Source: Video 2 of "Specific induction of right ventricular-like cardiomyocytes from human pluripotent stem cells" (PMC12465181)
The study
The authors differentiate human pluripotent stem cells into cardiomyocytes by GSK3β inhibition followed by Wnt inhibition, change signalling during mesoderm formation, and examine which heart-field progenitors and cardiomyocytes form.

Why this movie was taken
It shows the insulin-treated condition; Video 1 is the counterpart without insulin. Cells are HES3 TBX5-TdTomato/NKX2-5-eGFP double-reporter human embryonic stem cells on differentiation day 16 (caption; the text citing the videos says day 14), given B-27 containing insulin on day 0. eGFP reports NKX2-5 (cardiac cells of both heart fields); tdTomato reports TBX5 (used with NKX2-5 to tell first from second heart field). The movie is a screen recording of microscope software: live image at left, control panel at right. The highlighted button gives the channel: GFP in the first frame, PHASE (phase contrast) in the last; TxRed, RFP and TRANS buttons also exist. The panel shows 10x and a 24-well plate map. No clock or scale bar is visible in these two frames.

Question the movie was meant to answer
Do these cells show NKX2-5-eGFP and TBX5-tdTomato signal, and do they contract?

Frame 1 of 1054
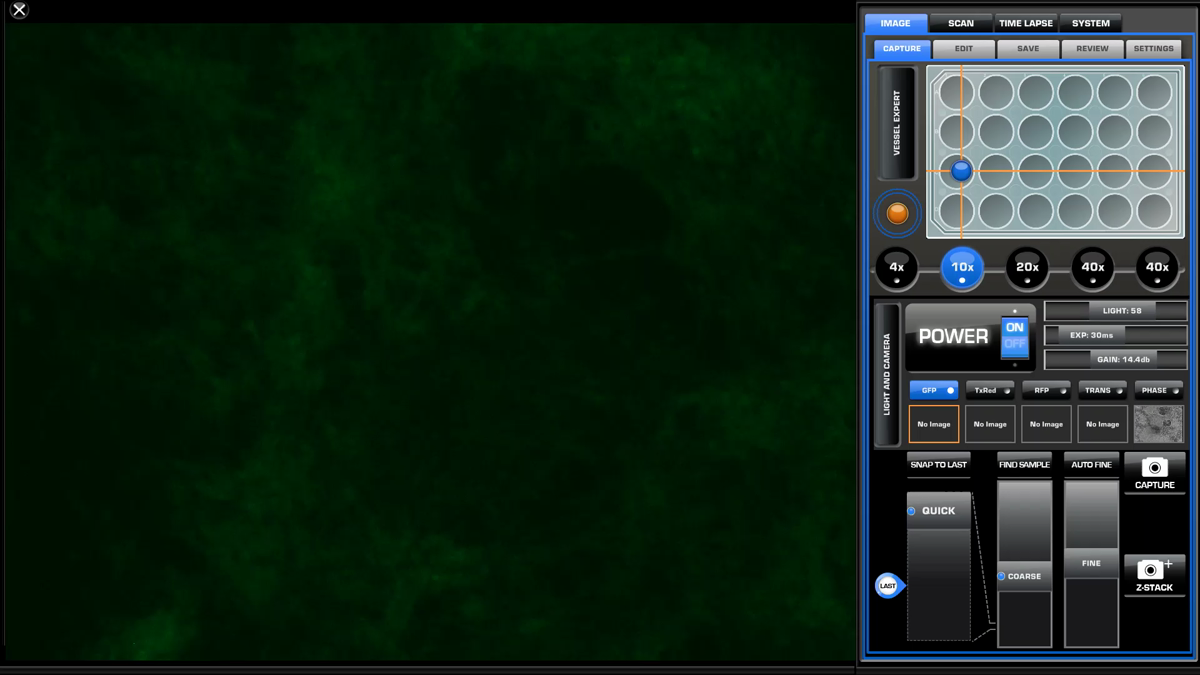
These human embryonic stem cells have been pushed through mesoderm toward heart muscle. GSK3β inhibition stabilises β-catenin and drives mesoderm formation, and later Wnt inhibition lets cardiac progenitors switch on NKX2-5, reported here by eGFP. In this double-reporter line, cells with both NKX2-5 and TBX5 are treated as first-heart-field-like, and cells with NKX2-5 alone as second-field-like [PMC8722677]. Cardiomyocytes that mature enough assemble sarcomeres, couple through gap junctions and beat as calcium waves spread between them. This culture received insulin on day 0; in other work, insulin acting through PI3K/AKT during early differentiation can impair cardiac mesoderm. The experiment asks whether these cells still reach a reporter-positive, contracting state.

At about two weeks, the culture gives a faint, uneven signal in the eGFP channel: hazy patches merge into broad dim areas, and one compact patch at the field's edge stands out. The insulin-free counterpart, filmed at the same light, exposure and gain, is brighter (median grey level about 30 against 22, brightest 1% about 58 against 39). This probably means weaker or sparser NKX2-5 expression here, although one field of each culture cannot prove it and autofluorescence may contribute. TBX5 is not being imaged yet, and a single frame cannot show whether the cells contract.

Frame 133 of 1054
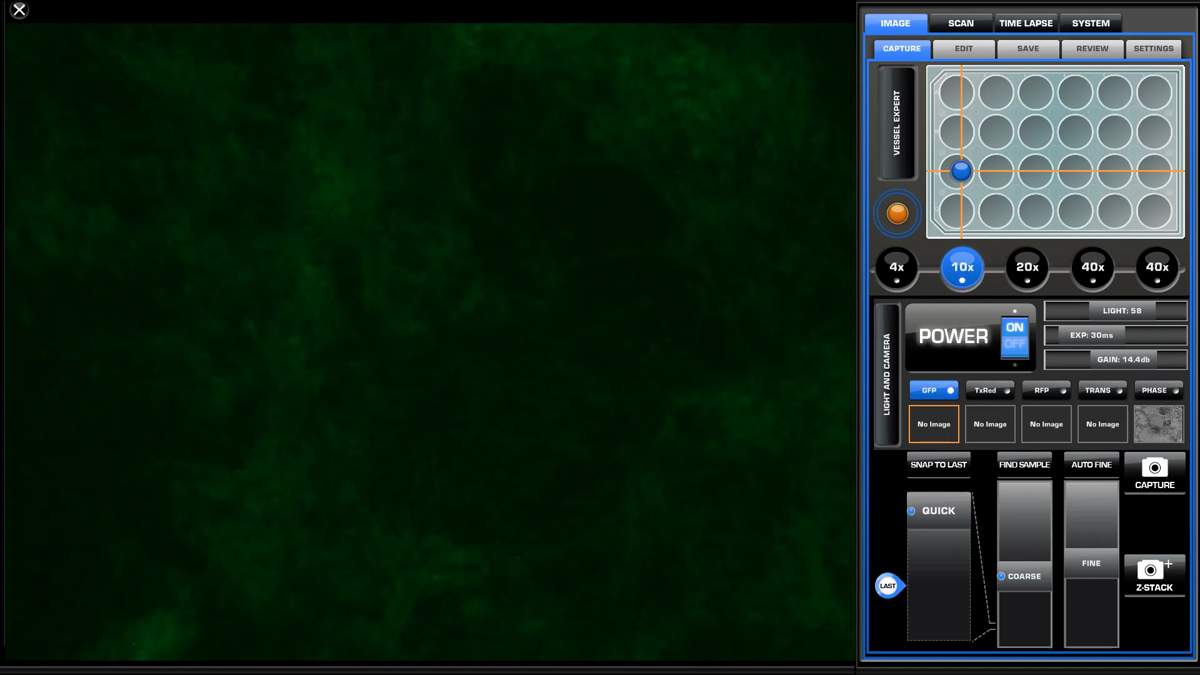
The layer contracts once, strongly enough to carry its NKX2-5-eGFP pattern with it. The patches sit still for about the first 74 frames, then are drawn abruptly out of place. The pull persists and deepens for some 30 frames, with the bright patch at the field's edge travelling inward by more than half a rounded cell's width, and most of the recoil follows within about ten frames. A slower creep brings the pattern close to its starting position. Different areas move by different amounts and in different directions, so neither a stage shift nor flicker explains it; cardiomyocytes shortening together and stretching their attached neighbours are the likely cause.

The eGFP itself stays equally bright, as expected of a stable protein whose level follows NKX2-5 transcription over hours to days. Because the labelled patches ride on the contraction, their signal belongs to attached, mechanically linked tissue and not to loose debris. It remains open whether the eGFP-bearing cells do the pulling or are merely pulled. A single contraction gives no rhythm, but this culture clearly contains working contractile cells.

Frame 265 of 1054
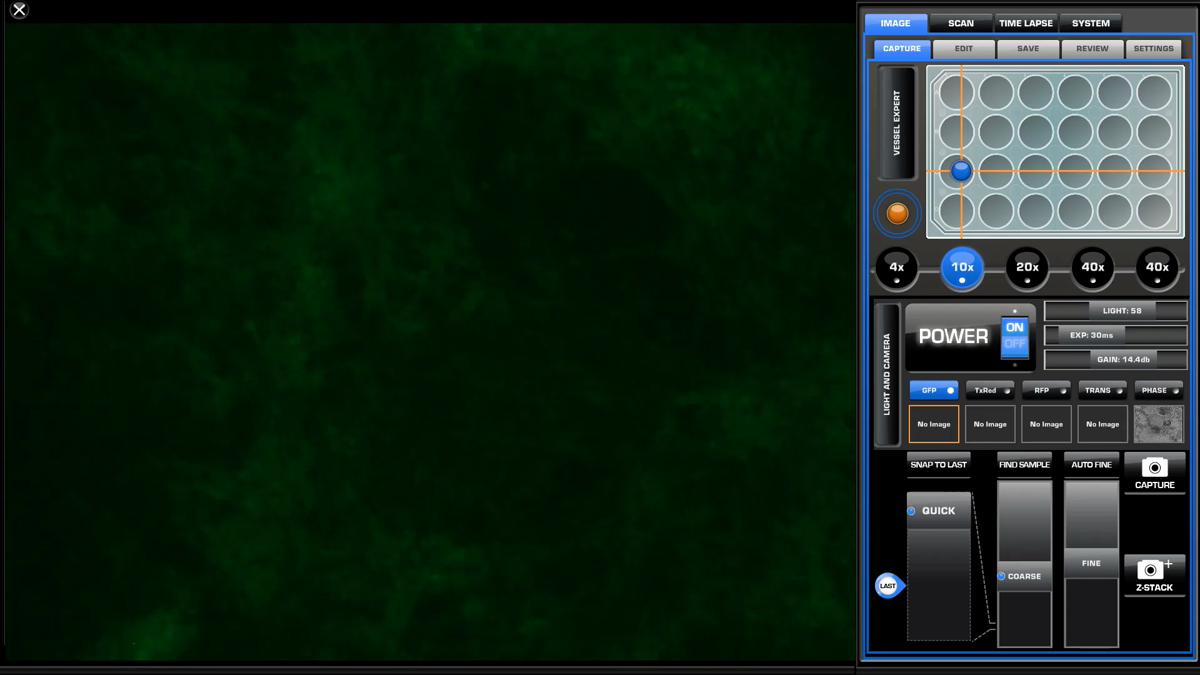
The culture rests after its contraction: the faint patches in the NKX2-5-eGFP channel finish a slight, slow creep toward their resting positions and then hold them. No second pull appears anywhere in the interval. The eGFP level stays the same, so the quiet says nothing new about NKX2-5 expression.

A pause of this length means that any beating is slow here. In the insulin-free counterpart, the same eGFP view shows the tissue pulled out of place about every 33 frames, so several beats would have fit into this stretch. Infrequent beating could mean few or weak pacemaking cells, immature electrical activity or poor conduction between muscle islands. Because eGFP reports NKX2-5 promoter activity and not calcium, the view cannot show whether cells fire electrically without shortening during the pause.

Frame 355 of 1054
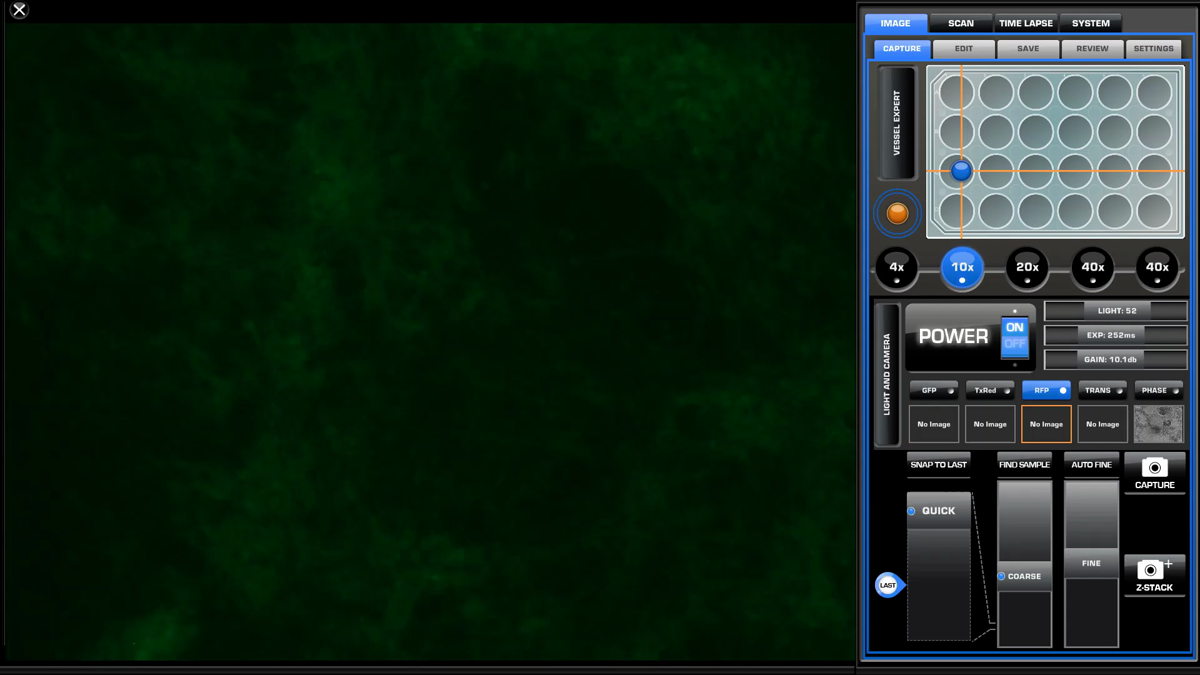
The cells reveal nothing new about TBX5 yet. The microscope has been switched to RFP, the likely channel for TBX5-tdTomato, with exposure raised from 30 to 252 ms, but the picture still shows the same faint patches in the same places and in the eGFP rendering. Separate reporters driven by different genes would be unlikely to match so exactly, so this is almost certainly the last NKX2-5-eGFP image held during the channel change. It should not be read as NKX2-5 and TBX5 being expressed in the same cells.

A held image also cannot show beating, so this stretch cannot be counted as part of the rest between contractions.

The coming tdTomato view matters because TBX5 helps separate heart fields: signal overlapping NKX2-5 would favour first-field-like cells, whereas its absence would fit second-field cells, poor cardiac differentiation or simply weak reporter expression.

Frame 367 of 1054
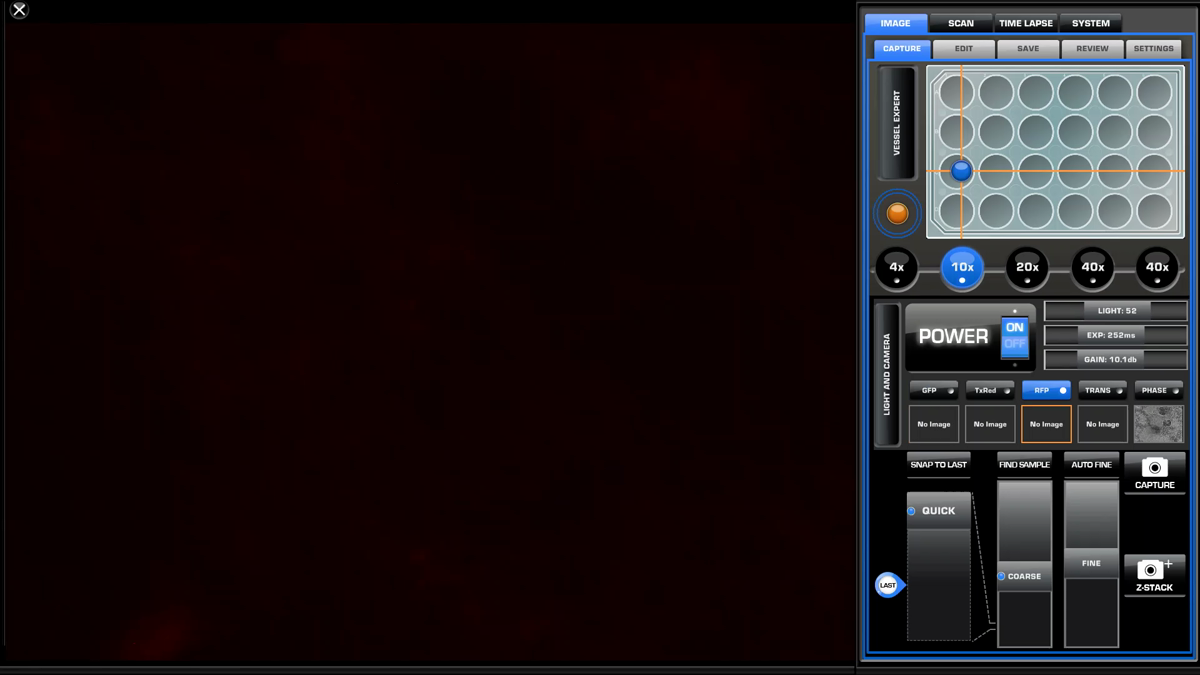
The culture shows very little TBX5-tdTomato now that the live RFP image has replaced the held eGFP picture, which supports the earlier reading of that mismatch. A few diffuse patches rise above a very dim layer, even at 252 ms. The insulin-free counterpart, at the same light, exposure and gain, is more than twice as bright in this channel (median grey level about 36 against 15). TBX5 expression is therefore probably rarer or weaker here, although the comparison rests on one field of each culture.

The strongest patch, at the field's edge, is also the brightest in the eGFP channel, and the faint background broadly follows the eGFP pattern too (correlation about 0.7). Cells co-expressing NKX2-5 and TBX5, as first-field derivatives would, could produce this, but so could thicker tissue that autofluoresces in both channels. The edge patch moved with the earlier contraction, so it is attached tissue and not a loose dying clump. Weak TBX5 does not by itself indicate second-field identity, since NKX2-5 signal is weak too. No beat can be judged over so short an interval.

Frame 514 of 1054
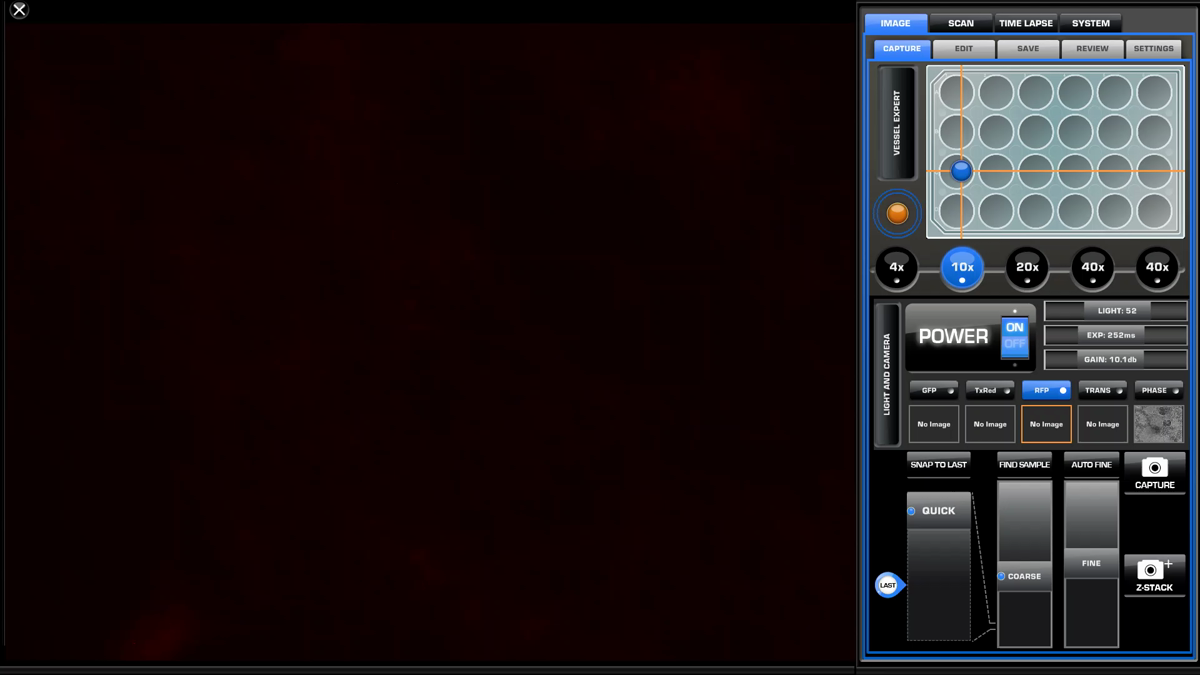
The culture did not visibly change: the few faint patches in the TBX5-tdTomato channel keep their places, and the rest of the layer stays very dim, with brightness differences no larger than flicker. The weak signal is therefore a lasting feature of this field and not a passing effect of the channel switch, which fits few or weakly TBX5-expressing cells. Persistence still cannot separate true tdTomato from autofluorescence, since both would stay steady over seconds.

No patch makes the inward pull and recoil seen earlier through eGFP, so no second contraction is established here. This is a weak test: the 252 ms exposure blurs fast movement, the signal is so dim that the recording preserves little fine detail, and cells without reporter signal could contract unseen. In the brighter insulin-free counterpart, beats do show through this channel, so exposure alone does not hide them. Phase contrast, which shows cells whatever genes they express, remains the better test.

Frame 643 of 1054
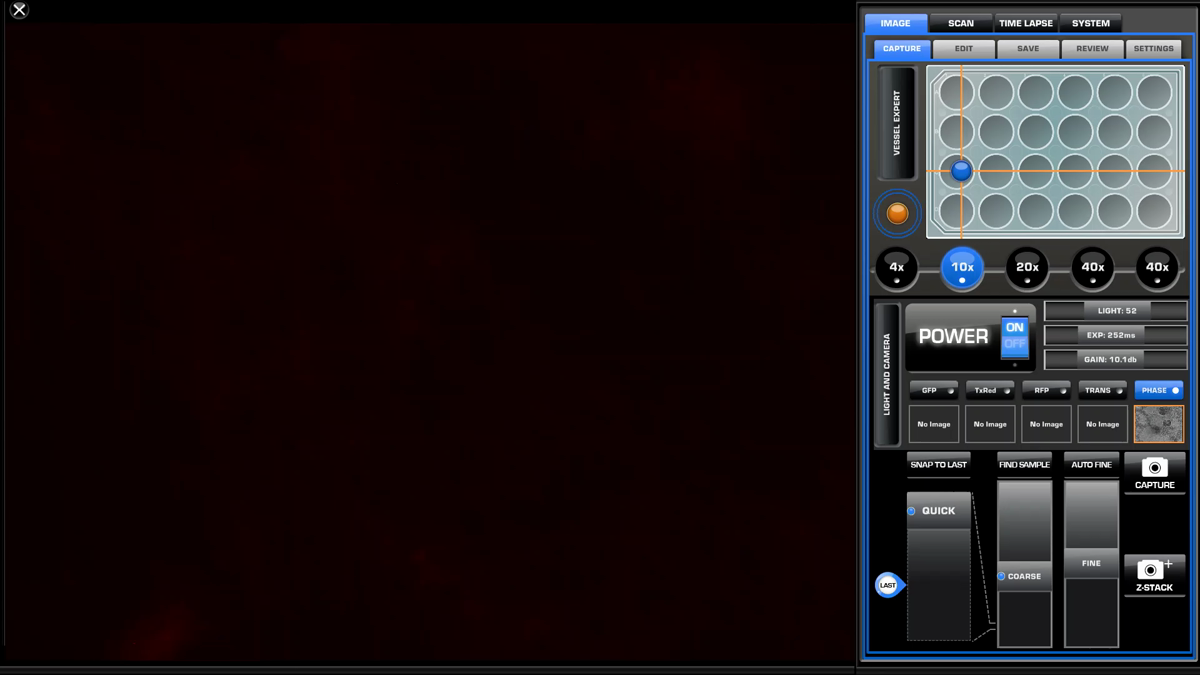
The culture shows no biological change: through the TBX5-tdTomato view, the same few faint patches persist over a nearly dark layer, with none brightening, spreading or moving, so the case for few or weakly TBX5-expressing cells stands. Phase contrast has now been selected, but the picture is still the tdTomato one at 252 ms, most likely a held image as at the earlier channel change. It therefore says nothing about how the cells look in phase or whether they beat at this moment.

The coming view will ask a different question, because phase contrast comes from cell thickness and refractive index and so reveals cells regardless of NKX2-5 or TBX5 expression. A dense, still layer would mean that cells survived but are not visibly contracting, whereas rhythmic tugging would reveal functional cardiomyocytes despite the weak reporters. Sparse or rounded cells would instead suggest that poor survival contributes to the low signal.

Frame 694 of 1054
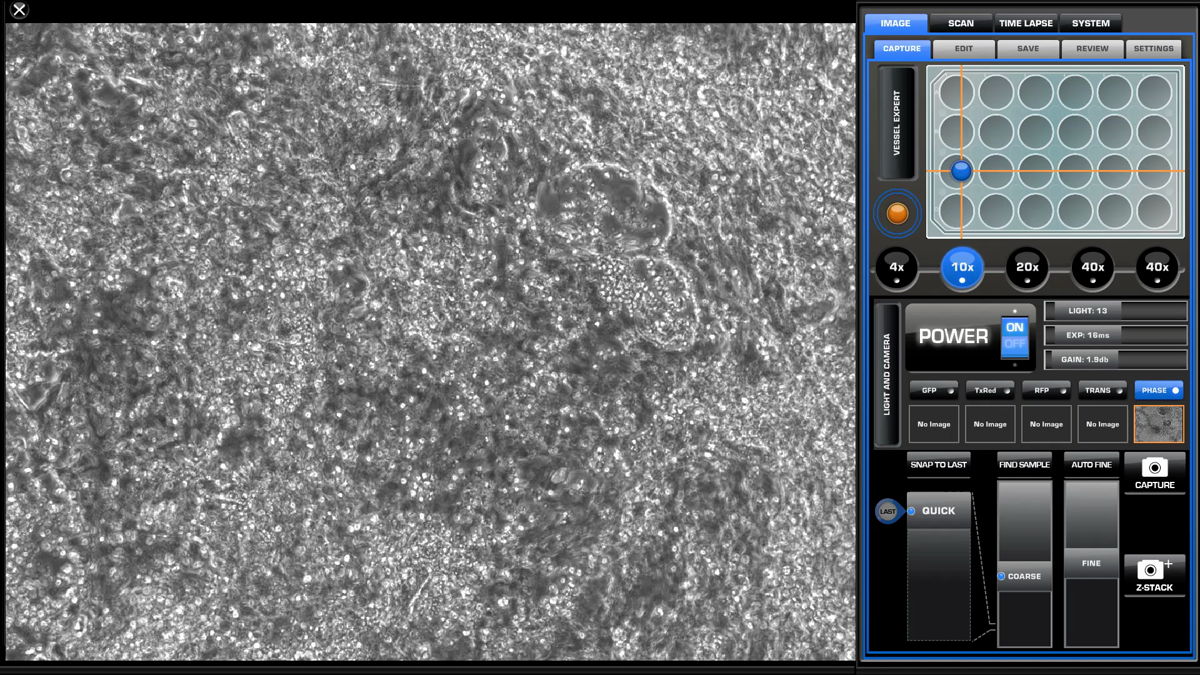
The culture turns out to be a crowded, continuous cell layer, so the weak NKX2-5-eGFP and TBX5-tdTomato signals are not explained by an empty or sparsely populated field. The live phase view shows tightly packed cells nearly everywhere, which makes it more likely that many cells survived but took a non-cardiac fate or express the reporters weakly.

The layer is mixed: elongated cells run in swirls, compact cells crowd other areas, and a bright rim encloses a smoother patch, perhaps a fold or fluid-filled dome. Many small, rounded, phase-bright cells are scattered across it. These may be dying or loosely attached, so some cell loss remains possible, although shape alone cannot establish death or cell type.

Contraction cannot be judged from this first live phase view. The 16 ms exposure is short enough to freeze a twitch, so comparing the coming moments will be a much stronger test of beating.

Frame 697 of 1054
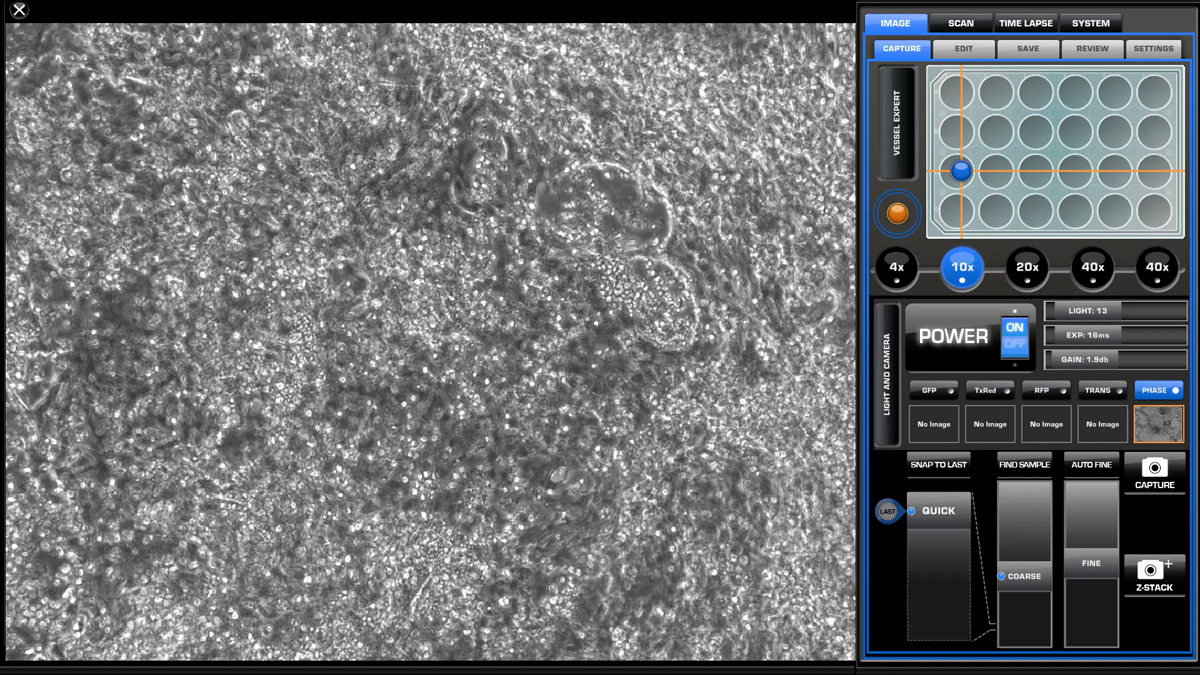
Neighbouring areas of the cell layer are caught pulling against one another. Within a few frames, cells in the middle of the sheet and in the flank beyond the cobbled cells shift by up to about half a rounded cell's width, the flank moving inward. Cells in the part of the sheet farthest from the rimmed structure shift the opposite way, back outward. The rimmed structure and its cobbled neighbours move little. A stage movement would carry everything together, a focus change would not produce opposed sideways shifts, and migration and division are far too slow. The likeliest cause is cardiomyocytes in separate parts of the layer shortening slightly out of step, each dragging attached neighbours through shared junctions and matrix.

This fits the contraction already seen through eGFP and shows that much of the layer takes part, not just a few twitching cells. The phase view probably opened during a contraction, with one region starting to release as another reached its strongest pull. Faint reporter signal therefore does not mean a lack of working muscle.

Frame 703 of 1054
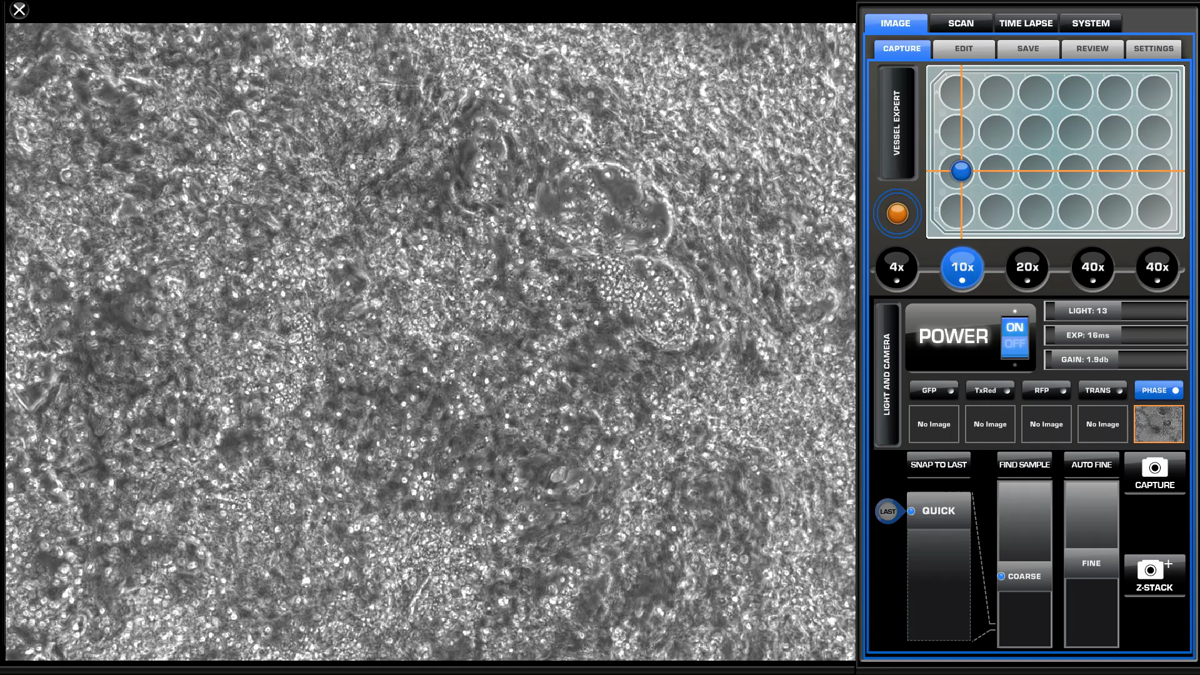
The layer begins to relax. Cells on both flanks and in the middle start back outward at the same time, giving up roughly a fifth of their displacement, and then hold for a few frames. Because opposite sides recoil in opposite directions while the rimmed structure stays put, this is tissue springing back and not a moving stage.

As cardiomyocytes pump calcium away, cross-bridges let go and the stretched neighbours and matrix pull the sheet open again. The smooth patch with a curved edge that opens in the dark area fits this outward recoil. The recoil starts together across regions that had been pulling slightly out of step, which suggests that they relax as one mechanically linked sheet. The screen recording refreshes in steps of a few frames, so the pause does not show that relaxation itself stalls. The tissue is still well displaced, so the contraction has not yet ended.

